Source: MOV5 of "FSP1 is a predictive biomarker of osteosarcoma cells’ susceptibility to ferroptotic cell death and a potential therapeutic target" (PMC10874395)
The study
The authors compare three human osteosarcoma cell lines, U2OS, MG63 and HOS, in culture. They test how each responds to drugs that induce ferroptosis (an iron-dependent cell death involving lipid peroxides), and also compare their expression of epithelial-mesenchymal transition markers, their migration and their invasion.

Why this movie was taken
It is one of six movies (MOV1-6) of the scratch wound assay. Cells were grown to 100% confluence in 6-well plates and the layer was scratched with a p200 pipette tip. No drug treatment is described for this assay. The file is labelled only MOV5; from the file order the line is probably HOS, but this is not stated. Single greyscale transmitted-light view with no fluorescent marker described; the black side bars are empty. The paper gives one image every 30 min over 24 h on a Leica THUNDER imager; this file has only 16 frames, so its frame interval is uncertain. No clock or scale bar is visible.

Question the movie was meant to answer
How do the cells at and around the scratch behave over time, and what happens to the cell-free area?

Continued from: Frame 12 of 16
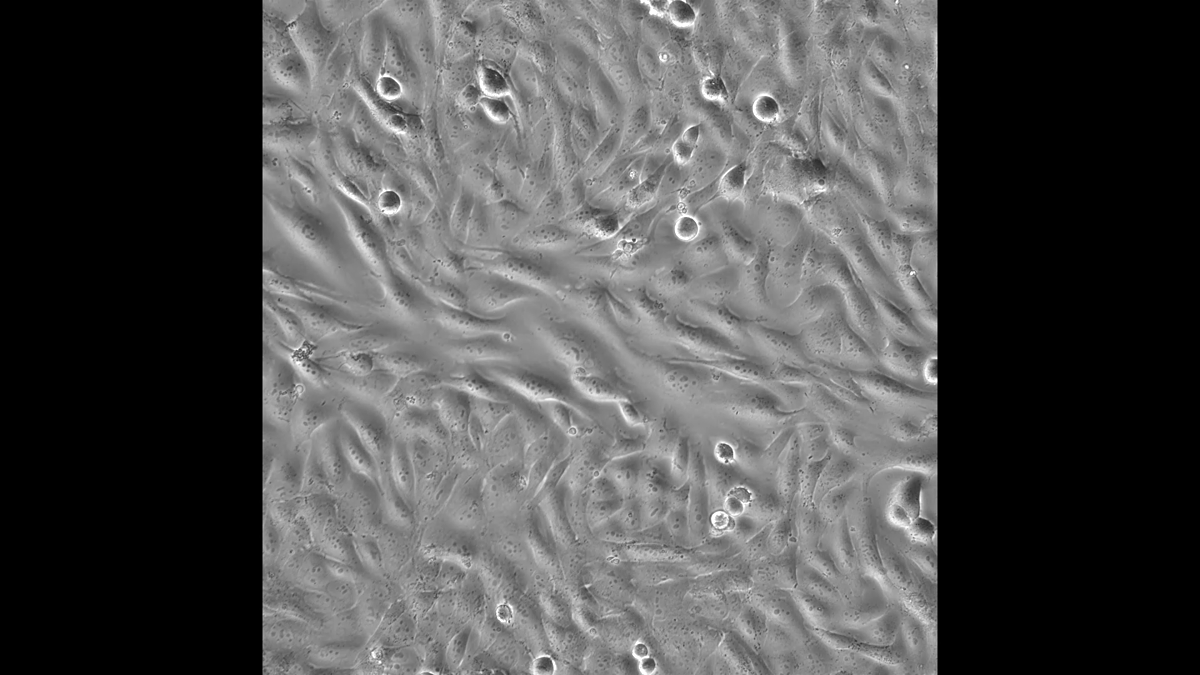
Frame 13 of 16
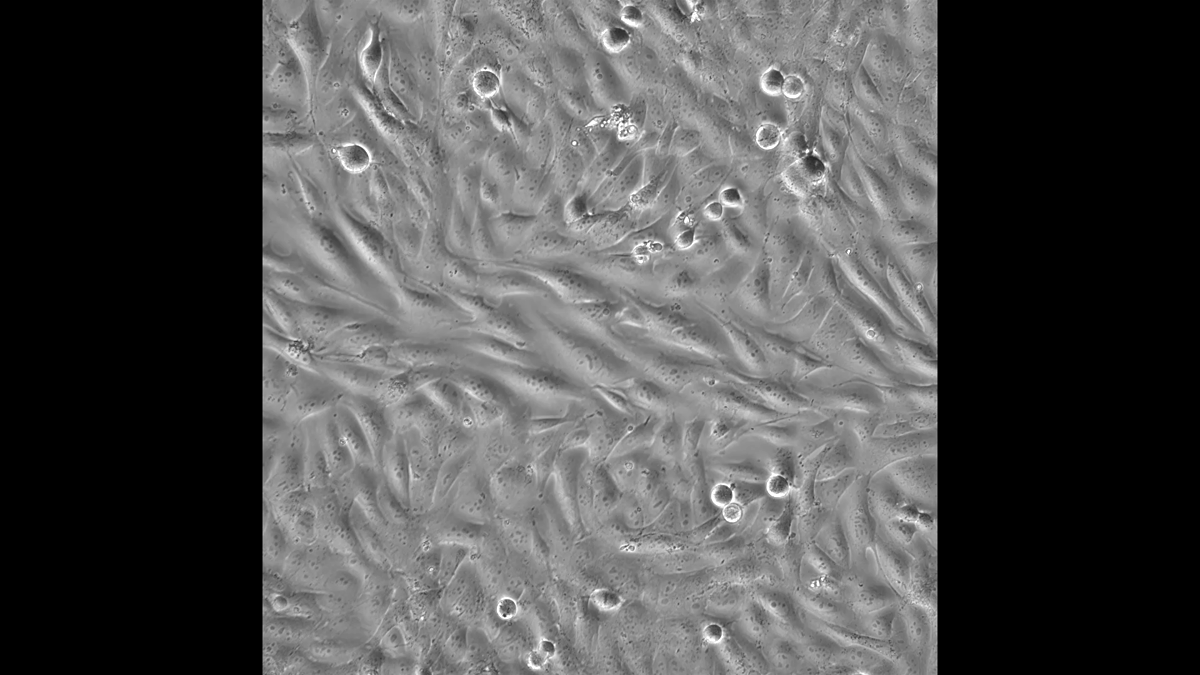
The former wound is now essentially a continuous layer: cells have extended into the central pocket and the strip along the lower front, leaving at most slivers of bare plastic. The newcomers lie as overlapping, near-parallel spindles along the old wound, while cells on either side keep more mixed orientations. The scar-like band therefore persists after closure, probably because crowding and neighbour guidance hold its cells in line. Overlapping cells also suggest that contact does not halt movement completely.

Division continues despite confluence. In the upper sheet, adjacent round cells now sit close to where a teardrop-shaped cell had been drawing up, so they are probably its daughters, and the bilobed cell is no longer recognisable there.

The broad granular upper-sheet cell has contracted around a dark, rounded body, which could reflect stress, death or an overlying cell. Vesicle clusters suggest some death nearby. The lower sheet's isolated sphere looks smoother again, so its earlier roughness was not progressive breakdown.

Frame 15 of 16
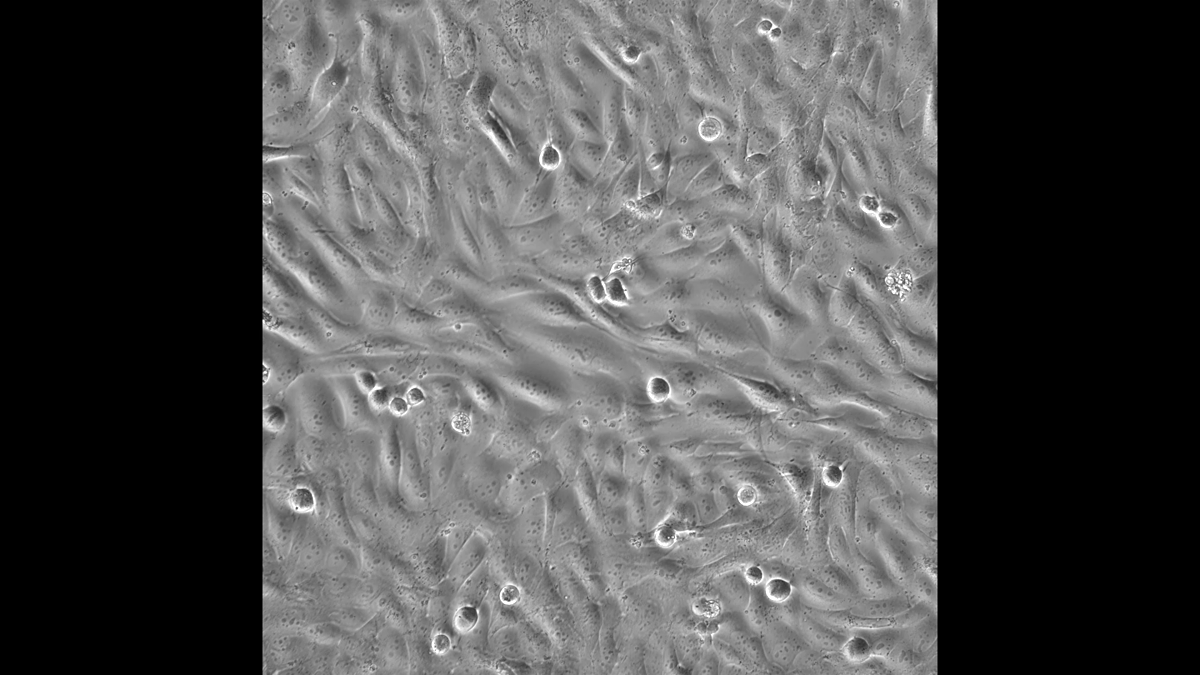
Division has now moved into the healed band itself, while its cells keep rearranging without any net front to advance. A cell along the former lower margin first drew up into an angular, contracted shape and is now a smooth sphere, the expected course of mitotic rounding. Near the upper margin, two half-moon cells lie face to face where no round cell stood one frame earlier, so rounding and cleavage probably fit within a single interval. Four small round cells replace one large sphere at the lower margin; two neighbouring divisions are likelier than one multipolar division, though neither was seen. Confluence has clearly not arrested this line's cell cycle.

The aligned band persists but is loosening, with some spindles giving way to broader, flatter cells as they overlap and spread.

The contracted granular upper-sheet cell no longer shows its dark sphere and looks flat, which argues against death there. New vesicle clusters elsewhere suggest scattered dying cells, though their mode of death cannot be read. At least one unspread sphere persists in the lower sheet.

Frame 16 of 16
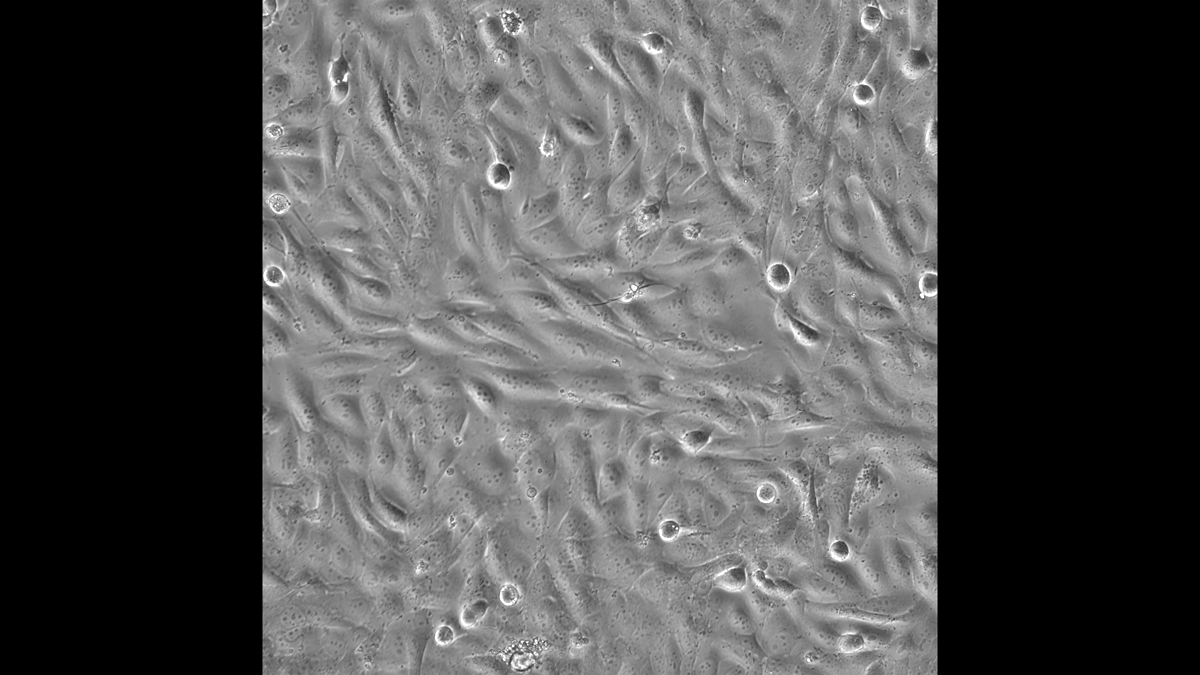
The closed wound is now being remodelled by division and respreading, with no front left to advance. The half-moon pair near the upper margin has given way to flat, elongated cells, and the four small spheres at the lower margin to spread ones. This supports their being daughters that rebuilt adhesions after mitosis. The lower-margin sphere has also gone. Meanwhile, a smooth sphere on retraction fibres has appeared among flat cells just above the band, probably a new mitosis.

The band remains aligned, with slender spindles along the old wound, so the loosening I noted was not progressive. A smooth patch near the new sphere could be thin lamella or a little bare plastic.

A vesicle cluster around a bright body in the lower sheet suggests a dying cell, while a few spheres there still have not respread.

Overall, crawling closed most of the gap, first as sheets, then with partly detached leaders. Without a proliferation block, division's share cannot be separated.

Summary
Scratching frees edge cells from their neighbours, and they crawl into the space. In other cells, Rac-driven actin protrusion (lamellipodia are lost in Rac-deficient fibroblasts, PMC3817791), integrin adhesion and myosin contraction power this; no molecule is labelled here. The interval is uncertain, so I give frame numbers; if the file spans 24 h, one frame is about 1.6 h.

At frame 1 the margins were ragged and the gap, about 55% of the field, held only loose spheres. By frame 2 edge cells had spread thin lamellae, and by frame 4 cell bodies followed and the gap was about a quarter smaller. From frame 6 spindle-shaped leaders pulled ahead on tails; two from the lower sheet parted by frame 8. Leaders spanned the gap by frame 10, when about 5% of the field was bare. Followers crowded in by frame 11, and by frame 13 the layer was essentially continuous. Cells then packed into an aligned band, while apparent divisions continued through frame 16 and a few vesiculated cells probably died.

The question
The movie answers this clearly for what happened: the cells migrate in and the cell-free area closes. Both sheets advance together at first (frames 2 to 4), then looser leaders cross and bridge the gap (frames 6 to 10) while the sheets keep pace. Only narrow pockets remain at frame 12, and at most slivers from frame 13 on. Loose spheres did not seed closure.

It answers only partly for rate and cause. Bare area falls almost steadily, by about 4 to 7% of the field per frame until frame 11, but without interval or scale no absolute speed can be given. MOV6 of the set closes on nearly the same frames and may be the same line, whereas MOV1 and MOV3 are still open at frame 16; this ranks them only if the intervals match. Division was not blocked, so its share cannot be separated, although early advance fits crawling. The identity as HOS is unconfirmed.

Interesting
Leaders separate from followers by thinning strands (frames 6 to 10). This could mean weak cell-cell adhesion, or traction exceeding slow rear release. I am sure of the separation, not the cause. Imaging labelled N-cadherin and paxillin, with and without mild myosin inhibition, would distinguish them.

Cells in the wound first slant across it, about 30 to 40 degrees from its axis (frames 8 to 9), then turn to about 20 degrees once it closes (frames 12 to 16), while the outer sheets stay less ordered. Steric packing, contact guidance or matrix left by the scratch could set this direction. I am confident of the band, but not its origin. Comparing scratches with removable inserts, tracking orientation and staining fibronectin would test this.

Rounded, probably mitotic cells persist after closure. Per cell-covered area, round bodies (dividing, dying and loose together) are no commoner from frame 9 on than at frames 4 to 7, so wounding does not visibly stimulate cycling; these tumour cells may simply ignore confluence. My confidence is moderate, because round shape does not prove mitosis. A FUCCI reporter with unwounded, medium-matched controls would test this, and mapping divisions by distance from the wound would show any local effect.

